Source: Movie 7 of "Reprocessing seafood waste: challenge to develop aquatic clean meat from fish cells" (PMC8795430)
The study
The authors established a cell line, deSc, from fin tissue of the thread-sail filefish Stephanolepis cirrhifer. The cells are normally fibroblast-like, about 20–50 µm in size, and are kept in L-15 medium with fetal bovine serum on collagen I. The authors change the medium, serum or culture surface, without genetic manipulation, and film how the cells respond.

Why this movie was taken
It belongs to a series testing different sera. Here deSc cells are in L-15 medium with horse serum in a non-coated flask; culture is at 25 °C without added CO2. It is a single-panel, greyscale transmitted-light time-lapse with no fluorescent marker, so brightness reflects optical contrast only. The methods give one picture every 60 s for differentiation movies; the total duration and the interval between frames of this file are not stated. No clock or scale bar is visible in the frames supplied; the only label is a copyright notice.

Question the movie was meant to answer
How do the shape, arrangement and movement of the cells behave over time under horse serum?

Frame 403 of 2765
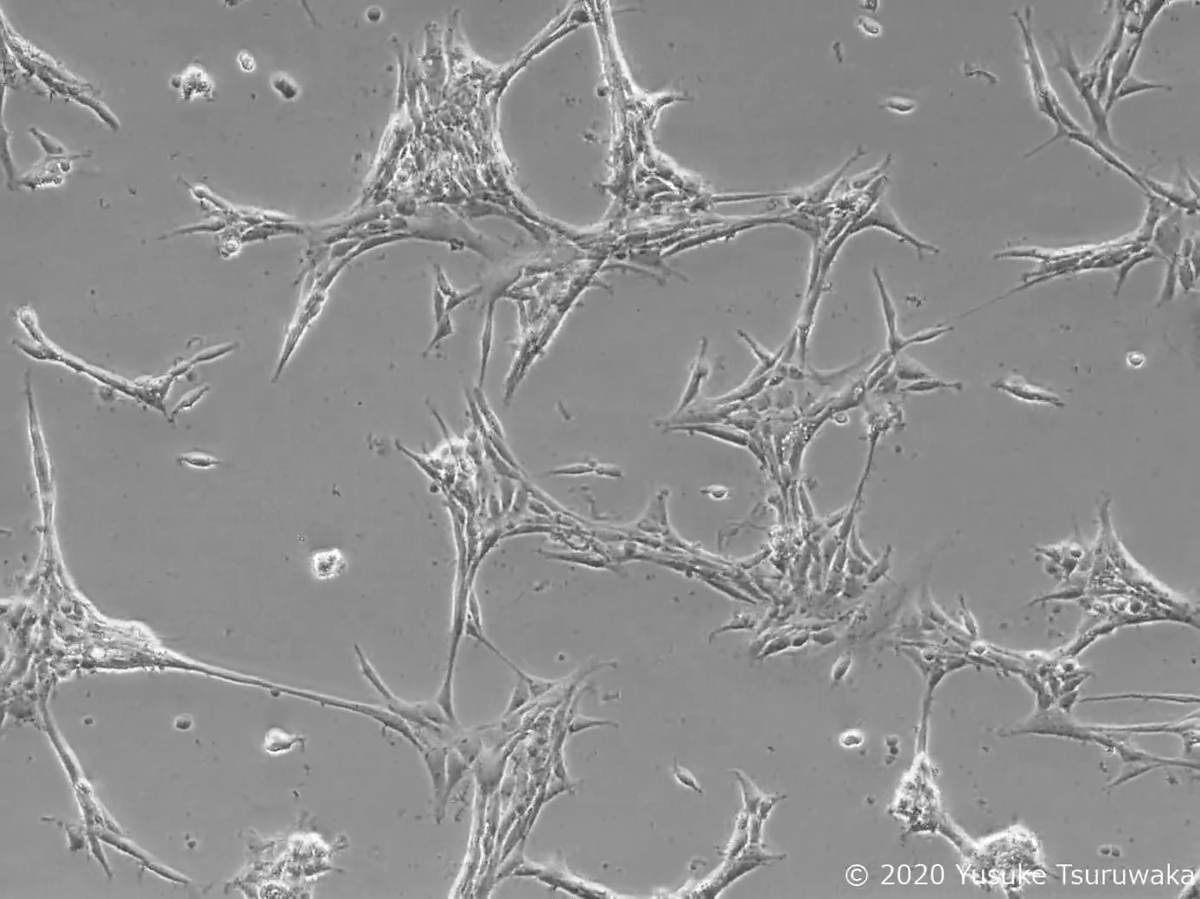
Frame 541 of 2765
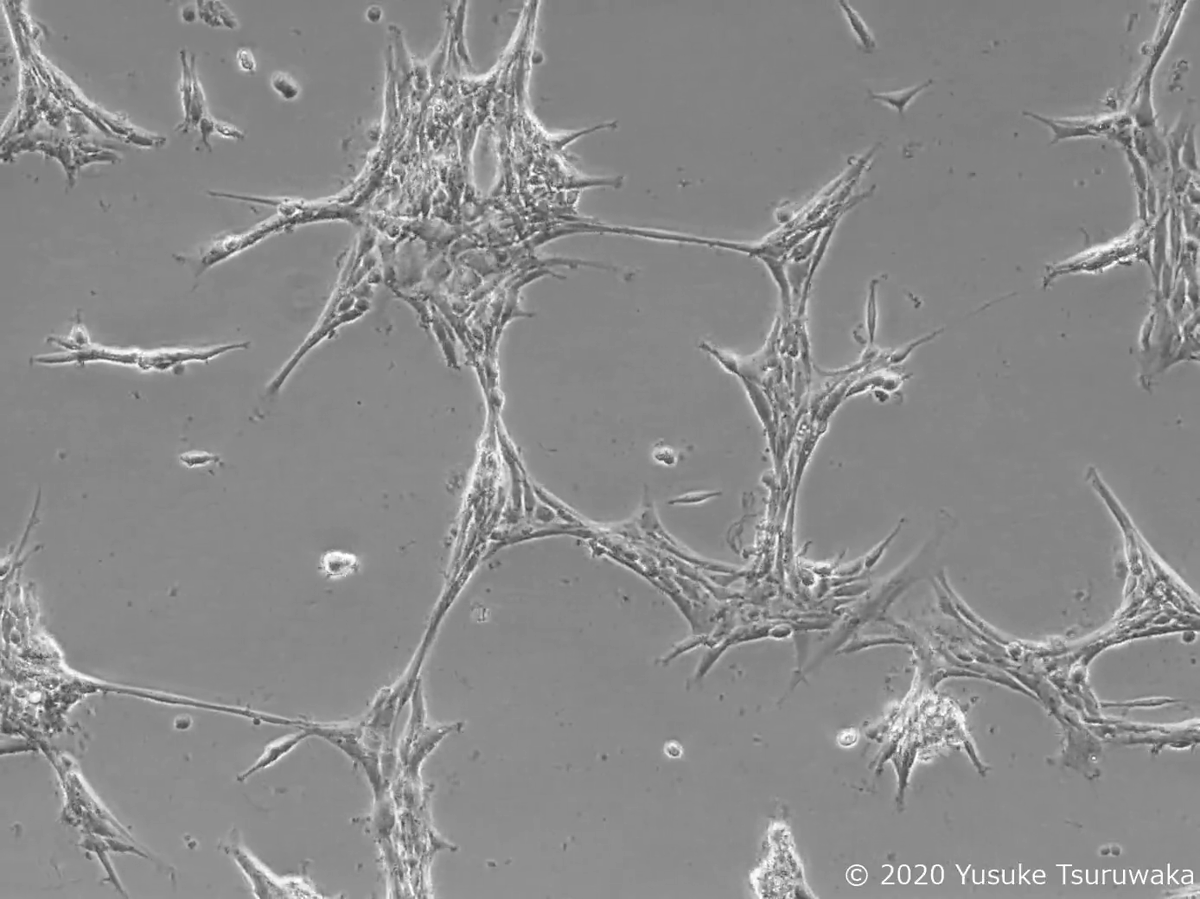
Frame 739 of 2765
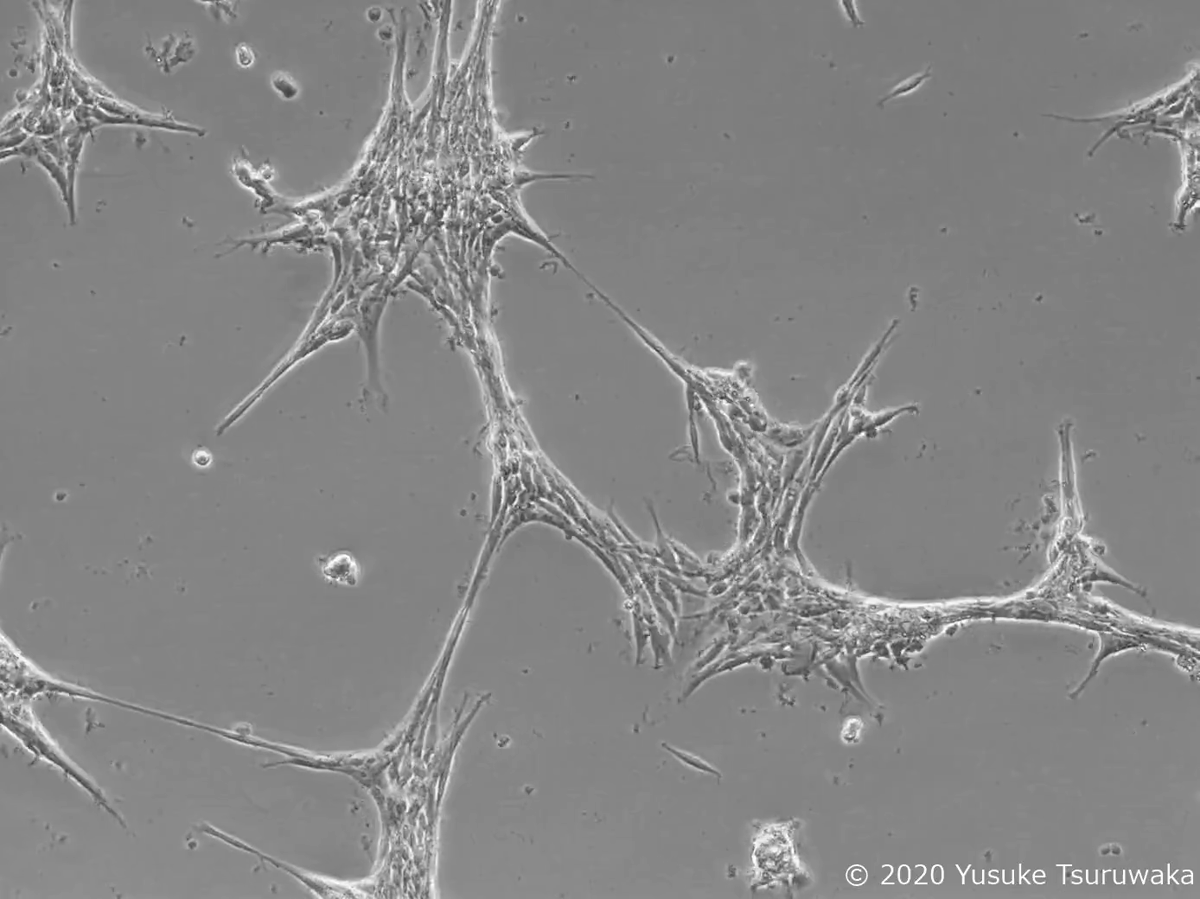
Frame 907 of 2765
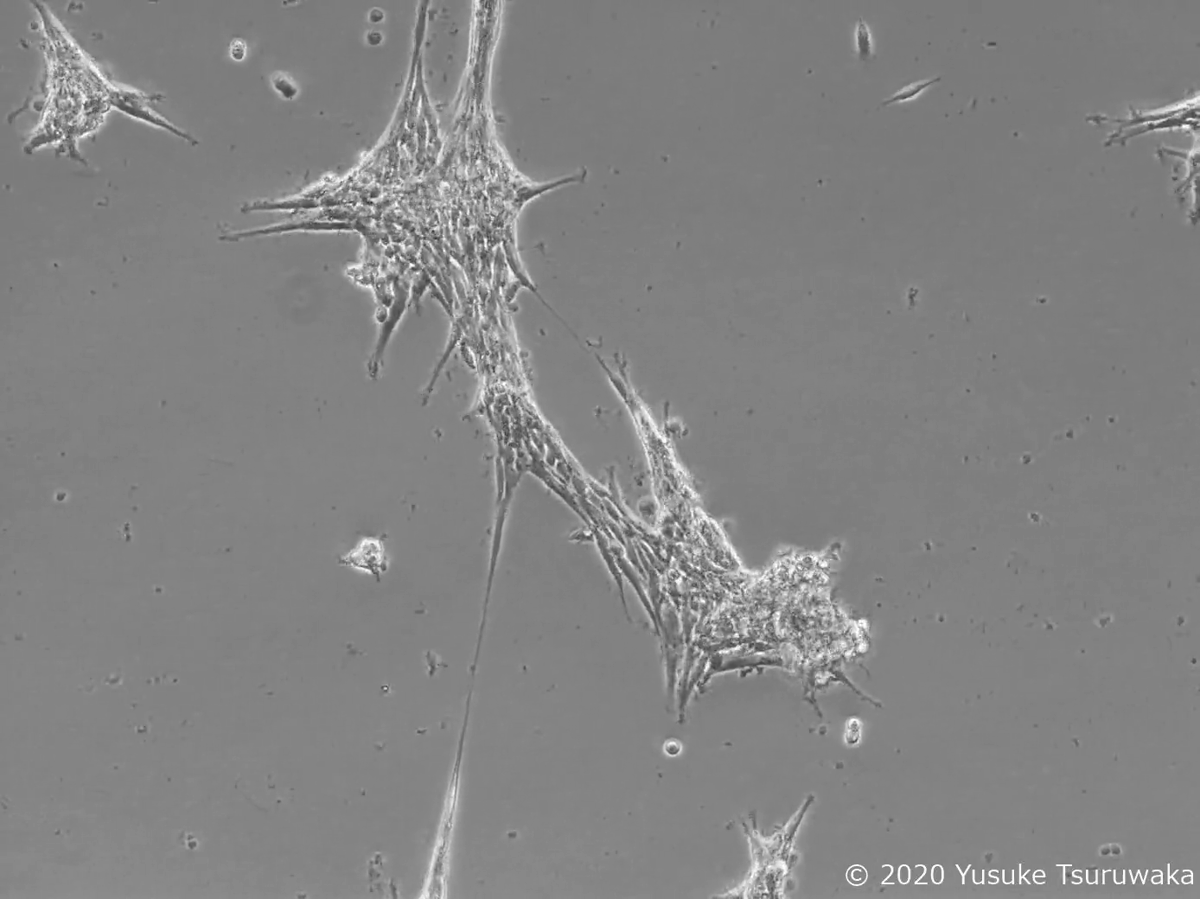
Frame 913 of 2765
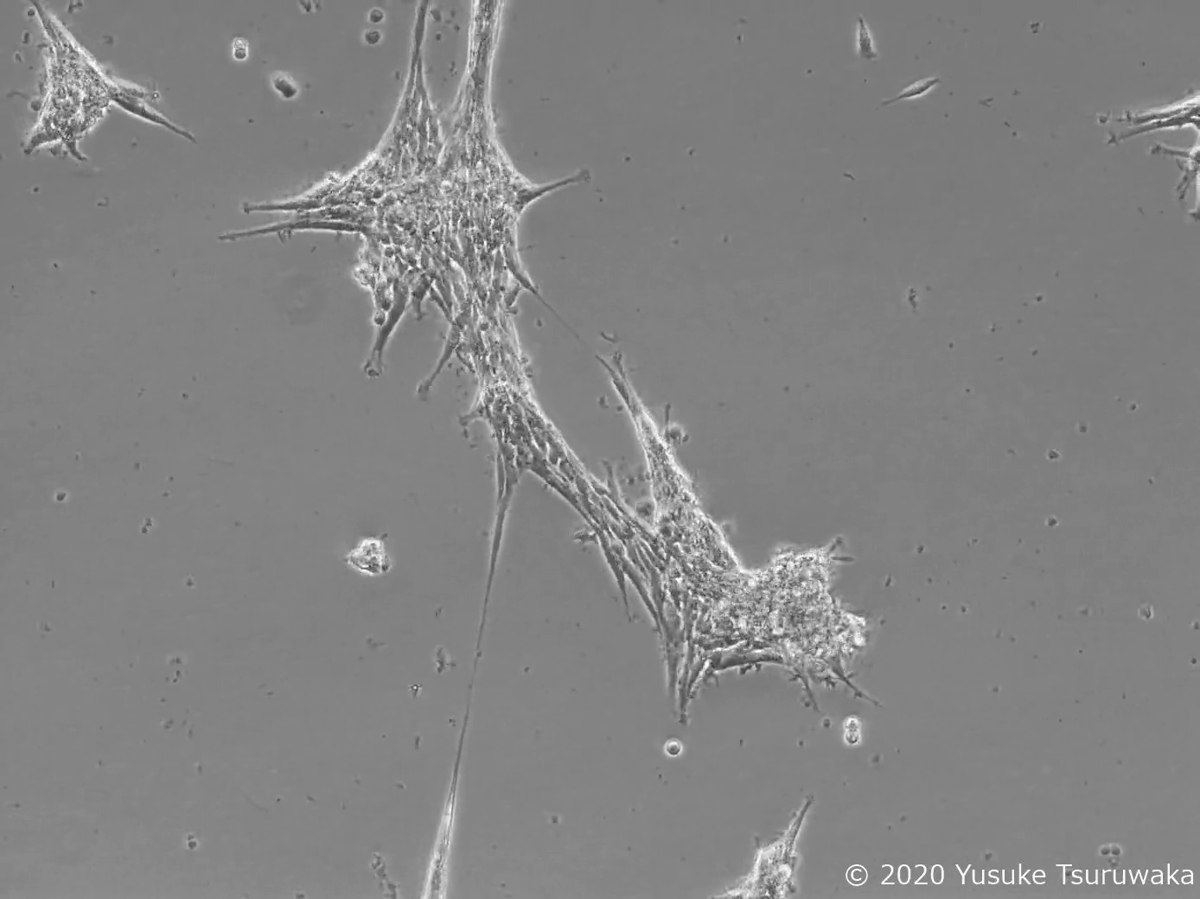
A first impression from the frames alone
A network arm lengthens onto a stationary lone cell, which then disappears at the arm tip. Seen: a lone spindle keeps nearly the same position from about frame 145, rounds up by frame 631 and stays in place. The arm of the upper mass lengthens toward it (frames 541, 631, 710, 739), touches it at 789, and by 868 the cell is no longer separate while the arm tip ends near its old position. By 907 the arm has shortened. The notes treat recruitment mainly as cells joining, but here the multicellular arm does the reaching and the target is passive. Inference: the arm may sense the cell by a secreted cue, or follow matrix or fine fibres the once-spindly cell left behind. Chance is a real alternative, because the arm already pointed roughly that way.

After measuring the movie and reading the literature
Growing cell arm meets and keeps lone cell
In one event in one fish-cell culture, an arm of cells grew until it met a nearly stationary round cell, which briefly looked two-lobed, rounded again, then stretched out as the arm's new tip; whether the arm was aimed at it cannot be settled from a single case.

Cause could not be tested: there is one event, no replicate field and no marker. What follows is one arm and one cell.

In horse serum the filefish cells gather into strands that contract into large masses. One strand at the lower left of the upper mass lengthens from about 99 to 154 px between frames 546 and 766, measured from a tracked but slightly moving root; the stage is still. The gap from its tip to a lone cell falls from 115 px at frame 351 to 24 px at 771, while that cell's centroid SD is under 3 px.

The cell does not simply vanish. A spindle since about frame 121, it rounds around 561-651, elongates at 761, is two-lobed at 766 as the arm arrives, and shows one round outline by 806. At 816-831 it stretches along the arm and puts out a process on the far side; by 861-896 it is the tapered arm tip. The last step is therefore respreading by the target. The arm is then lost between 896 and 901, before the mass collapses by 916.

Was the arm aimed? Evidence is divided. In favour, the shaft's line cut the cell in 57 of 67 frames after 451, the larger tip steps pointed within 18 degrees of it, and 6 of 6 snapshots gave low chance percentiles (0.03-0.18), a range reached by only 1 of 20 other tip-cell pairs. But those snapshots are one arm, picked because it hit. Against, the heading drifted from 14 degrees on one side to 13 on the other, the approach slowed, the 20 other pairs showed no bias (mean percentile 0.55), and another arm grew long with no target while a nearby cluster was ignored. Two lone cells also joined without an arm. I favour chance encounter and adhesion at about 60%.

The two-lobed stage resembles a division that reversed. In Movie 1, 2 of 2 divisions followed gave two lasting daughters. However, a two-cell doublet in this movie also goes from two-lobed to one round outline, and another lone cell rounded and respread without dividing, so I give reversal about 30%.

The paper reports aggregation, fusion and migration of the masses, and says spheroids take in surrounding cells; its CoCoon figures show radiating processes but no such event. Fibroblast sprouts turning toward neighbouring aggregates are known in gel. This is a clear single example of recruitment, of low interest.

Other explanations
1. Arm guided by a secreted cue, matrix or fine fibres left by the lone cell (about 30%; about 10% left for neither). For: the direction results and overlap with rounding. Against: no bias in 20 other pairs, slowing near the cell, 1 of 1 followed other arm grew with no target. No fibre visible, but phase contrast may miss one.
2. Target purely passive (about 10% for the final step): against, the cell elongates and sends out a process away from the arm at 826-831.
3. Cell floats away or dies: rejected for this event.
4. Two lobes at 766 are a division that reversed (about 30%), against two daughters or two stacked cells overlapping, or a shape change without division (about 70%). For: smooth sphere, elongation, symmetric lobes. Against: a two-cell doublet in the same movie goes from two-lobed (2091) to one round outline (2141), so one outline need not mean one cell; 1 of 1 lone cell followed at 1681-1866 rounded and respread without dividing; rounding here lasted 100+ frames against under about 15 in 2 normal divisions of Movie 1, both of which left two daughters (frame intervals of the two files may differ).
5. Drift or splice: no drift; no repeated frames, and no jump in frame difference at contact.
Groups 1-3 and 4 are separate questions.

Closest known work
Nearest opened: PMC12524158 (passages): MRC-5 lung fibroblast aggregates in Matrigel; some sprouts change direction to grow toward a close neighbouring aggregate. Same: fibroblast multicellular arm meets another cell body. Differs: 3D gel, aggregates as targets, directed turning reported. Left as new here: a single lone cell on bare plastic that respreads as the arm's tip, n = 1.
PMC10667370 (opened, passages): model in which contact forces between elongated cells make networks and branches without chemoattractant. Differs: endothelial, simulated.
PMC6594931 (not opened, abstract opening only): tip cell overtaking in endothelial sprouts.
PMC5505699 (not opened, abstract opening only): mitosis can drive entosis; no engulfment seen here.
PMC6834294 (not opened, abstract opening only): contractility shapes networks.

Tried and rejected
My earlier reading that the heading 'swept past' the cell was too strong: the shaft line still cut the cell in 57 of 67 frames after 451, and the larger steps pointed at it. Automatic tip detection at a loose threshold merged tip and cell after 781 and was redone with the cell masked. A possible second capture in the network loop (541-751) was a strand moving across a lone cell, not an arm growing. Movie 6 as a repeat: no comparable arms. First attempt to view other movies failed as they were unopened. The fates of the 20 other tip-cell pairs were not followed. Searches found no exact match.

